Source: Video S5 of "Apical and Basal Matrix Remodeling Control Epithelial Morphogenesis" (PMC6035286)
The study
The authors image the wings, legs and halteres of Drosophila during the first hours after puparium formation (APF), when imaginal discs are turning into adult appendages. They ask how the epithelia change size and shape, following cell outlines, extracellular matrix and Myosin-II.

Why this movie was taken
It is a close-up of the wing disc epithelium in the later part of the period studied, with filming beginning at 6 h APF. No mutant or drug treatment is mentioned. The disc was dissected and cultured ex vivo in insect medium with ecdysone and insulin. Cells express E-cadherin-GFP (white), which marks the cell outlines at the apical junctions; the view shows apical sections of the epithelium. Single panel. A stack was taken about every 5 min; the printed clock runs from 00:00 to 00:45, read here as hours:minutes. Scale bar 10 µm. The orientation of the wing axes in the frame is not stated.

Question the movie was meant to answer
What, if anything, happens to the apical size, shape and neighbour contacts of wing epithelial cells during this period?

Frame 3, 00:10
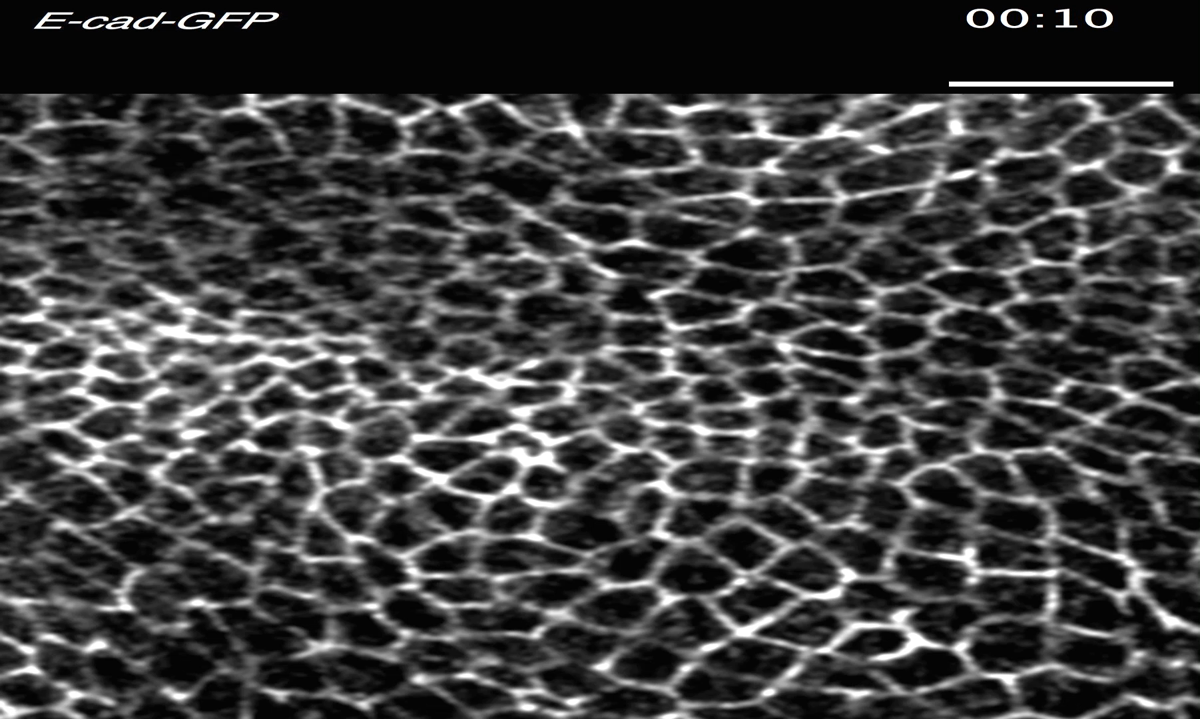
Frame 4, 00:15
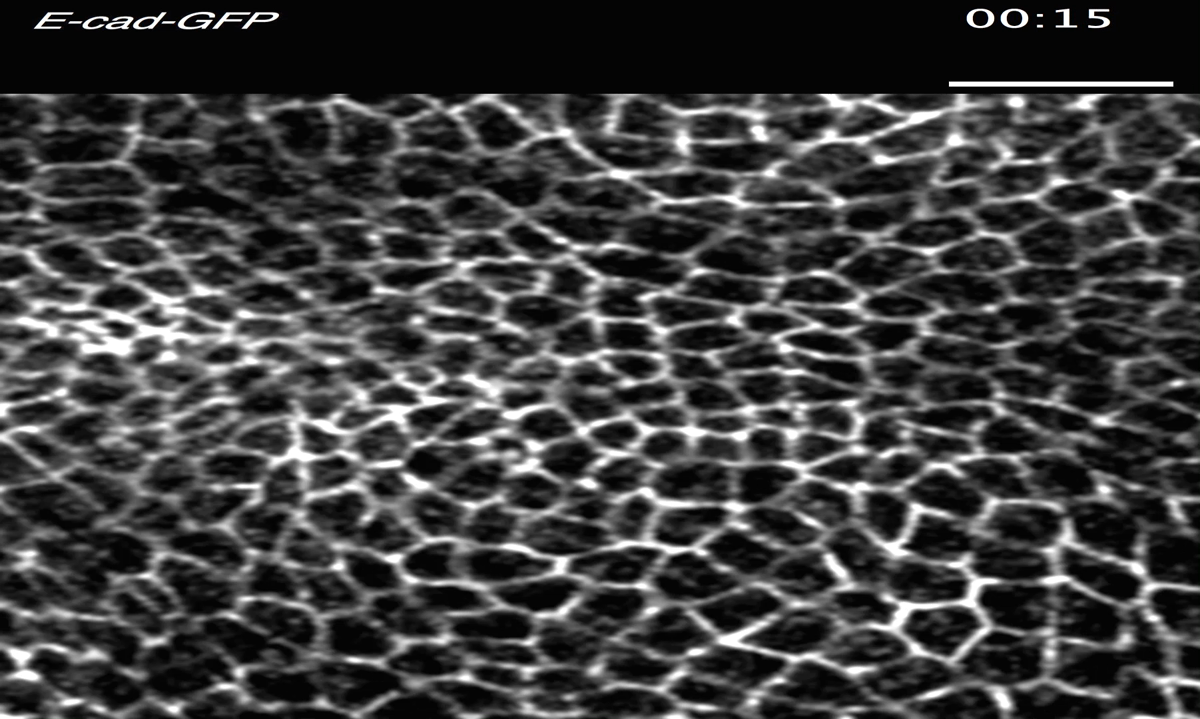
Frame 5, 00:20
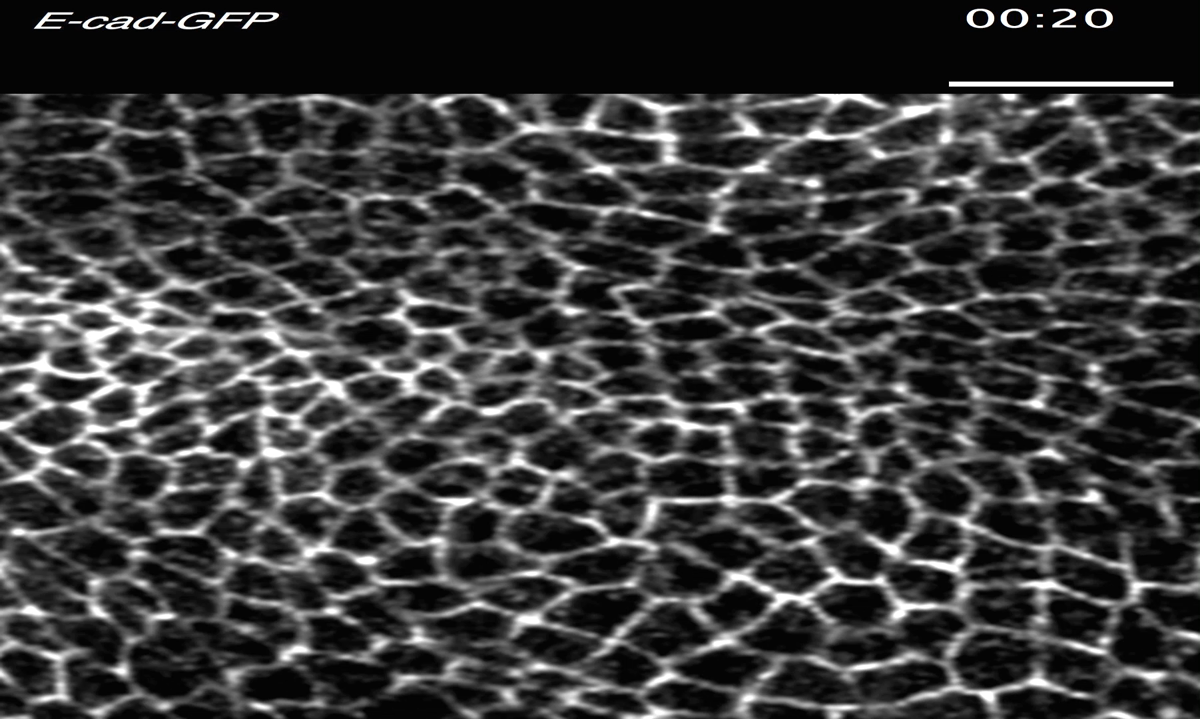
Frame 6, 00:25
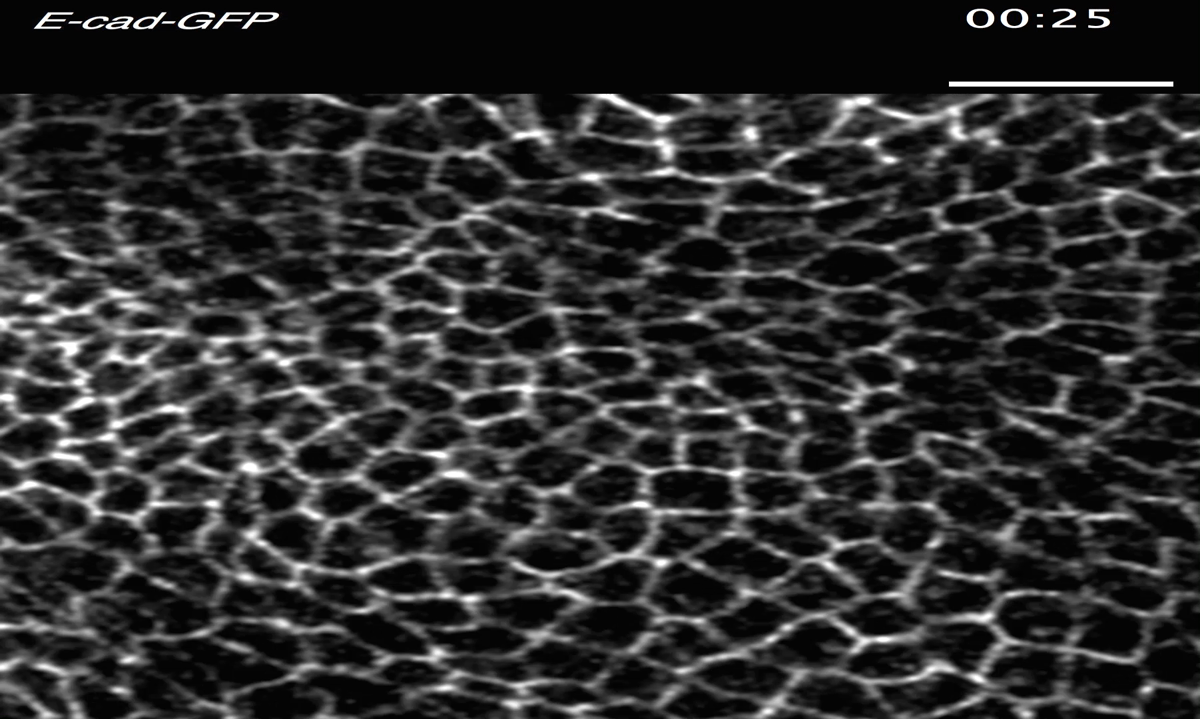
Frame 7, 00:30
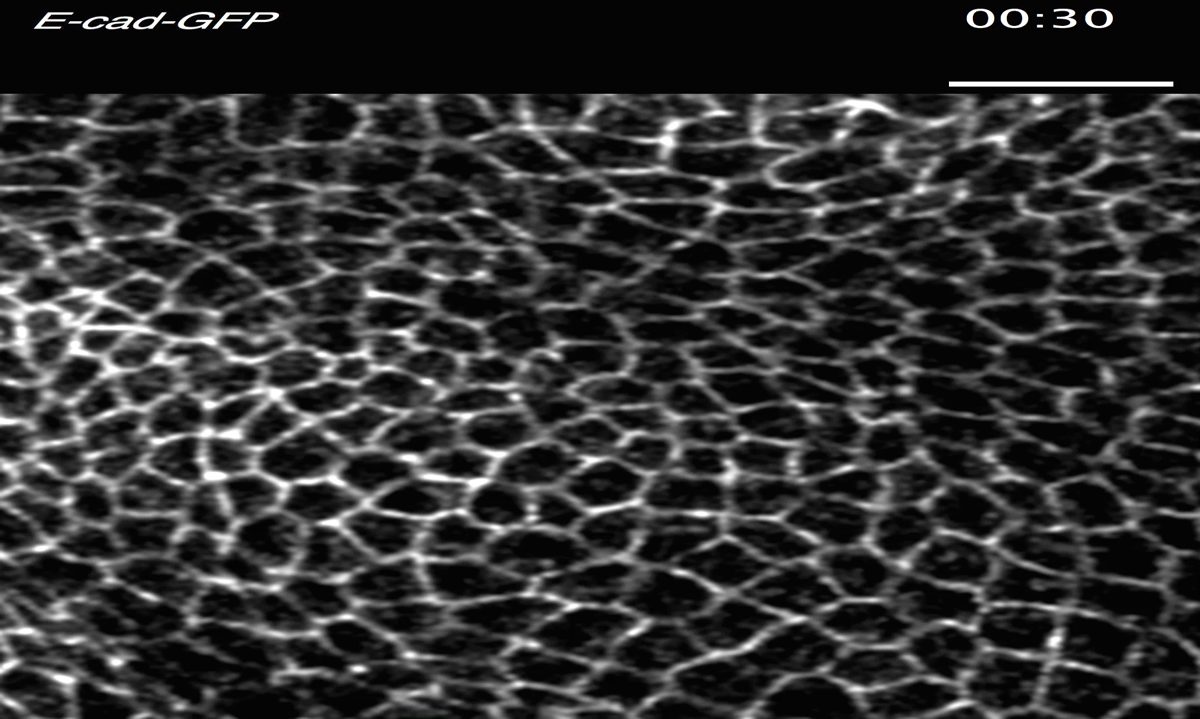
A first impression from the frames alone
The smallest apices expand most, so cell sizes become similar. Frames: band cells gain about 40% and flank cells about 15% or less, and the crowded band that is obvious at the start is hard to distinguish at the end. Inference: uniform flattening should enlarge all cells by the same fraction, so the band may be under a local apical constraint that is released, such as higher Myosin-II tension or retained apical matrix. It may instead be a stiffness or fate domain, such as the future margin, or a crease that opens.

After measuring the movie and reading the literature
Smallest wing cells catch up during flattening
In one cultured fly wing, tracked cells of a tightly packed band widened their visible surfaces by about half in 35 minutes while tracked cells beside it gained about a tenth, so the two became nearly the same size in the image; a crease flattening out may explain part or even all of the difference.

First, what is missing: no z data, so projected growth cannot be corrected for surface slope; no second well-resolved wing; and no marker for Myosin-II, matrix or vein. The one other movie at this stage, Video S1, does not show the effect, although its cells are barely resolved.

As the prepupal wing flattens, its columnar cells become cuboidal and their apices widen. The source paper treats this as isometric and gives averages. The first reader noticed that a crowded band seems to catch up with its roomier neighbours.

In the image, it does. Frame 10 warped back onto frame 3 matches outline for outline over most of the field, so the same cells are followed. I tracked 139 of 370 segmented regions. Band cells (65 of 121) grew 1.49-fold over 35 min; flank cells (49 of 193) grew 1.09-fold, and the band-to-flank size ratio rose from 0.64 to 0.97. The deformation field, which needs no segmentation, gives the same central gain. Regression to the mean does not explain it: sorting by area from earlier frames still gives gains of 1.61 to 1.12 from smallest to largest quartile, and an interval without growth gives no relation. Size still predicts gain after a smooth fit of position.

How much is true growth is open. Vertically the band stretches (1.25) while the upper flank shrinks (0.91), as a surface changing slope would. Horizontally, where rotation about the band's axis has no effect, the pooled gain is still larger in the band (1.18 against 1.10). But that excess is clear only in the middle third; at each end one flank equals or exceeds the band. Small cells also gain more horizontally within the flanks, so a rule confined to the band is not supported. I put real catch-up plus unbending at about 55% and unbending alone at about 35%.

The band resembles the bright, small-celled spot and lines in Videos S1 and S6, perhaps a provein or midline; this is inferred. In S6, before flattening, the bright-to-dim area ratio stays 0.60-0.64; in S5 it rises from 0.63 to 0.87.

The nearest known result is a radial apical-area gradient that relaxes by 4 h in the everting disc. What remains new is tracked cells of one band, later, in one wing. Local release of Myosin-II or matrix is untested; the paper shows general apical loss of Myosin-II only. A surface-projected stack with a vein marker would decide.

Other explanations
1. Crease opening or changing tilt alone, about 35%. For: band stretches vertically (1.25) while the upper flank shrinks (0.91); the haze beside the bright band at the start suggests a slope; the horizontal excess is not uniform along the band. Against: pooled horizontal intervals are separate and the middle third differs clearly. The deciding test, z-stack surface projection, cannot be run: no z data are supplied.
2. Uniform fractional flattening with only projection differences is the same rival in biological terms; w^2 is 1.39 (1.34-1.54) in the band and 1.22 (1.14-1.30) in flanks, assuming isotropy.
3. Regression to the mean or segmentation error, about 3%. Against: independent-size quartiles, null interval, Jacobian.
4. Drift or selective tracking, about 5%. Drift is excluded by the overlay; selective loss of flank cells is not fully excluded, though the Jacobian agrees.
5. Local release of apical Myosin-II or matrix: a mechanism, untested. The paper shows general apical loss of Myosin-II; the text and legends read describe no band-specific loss.
6. Future margin: less likely, because the margin rims the wing in S1 while bright lines run within the blade; inferred.

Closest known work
Nearest: PMC11637009 (opened at passages). In the everting disc a radial apical-area gradient outside the DV boundary relaxes gradually by 4 h APF, and areas expand markedly between 4 and 6 h. Same: apical-area differences smooth out during wing-disc morphogenesis. Differs: snapshots, radial gradient, earlier. Left as new: tracked cells of one band after 6 h, and the size dependence of projected gain.
PMC6035286 (source, opened): mean expansion only.
PMC11014958 (opened at passages): cells are smaller in vein regions at 14.5-18 h; no differential gain.
PMC13728232 and PMC4574473 (abstract openings only): curvature inversion at the larval-pupal step; later wing-blade flows.

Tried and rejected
Not run: surface projection (no z data), a vein or margin marker, Myosin-II or matrix in the band, laser cuts, and a second well-resolved wing. Rigid phase correlation was inadequate; the first deformable run timed out before saving. Tracking in Video S1 failed as a composite (correlation 0.18-0.21, break at 15->16), so its Jacobians are not used; cell-centre counts there were noisy. Size-gain tests that were neutral: gain against late area at frame 9 gives -0.07; a naive (non-independent) null gives -0.15, p=0.048, showing a small regression bias when sizes are not independent. My earlier idea that size matters only inside the band is withdrawn, because horizontal gain shows it in flanks too. Fading brightness is not read as E-cadherin loss: bleaching and focus are uncontrolled.

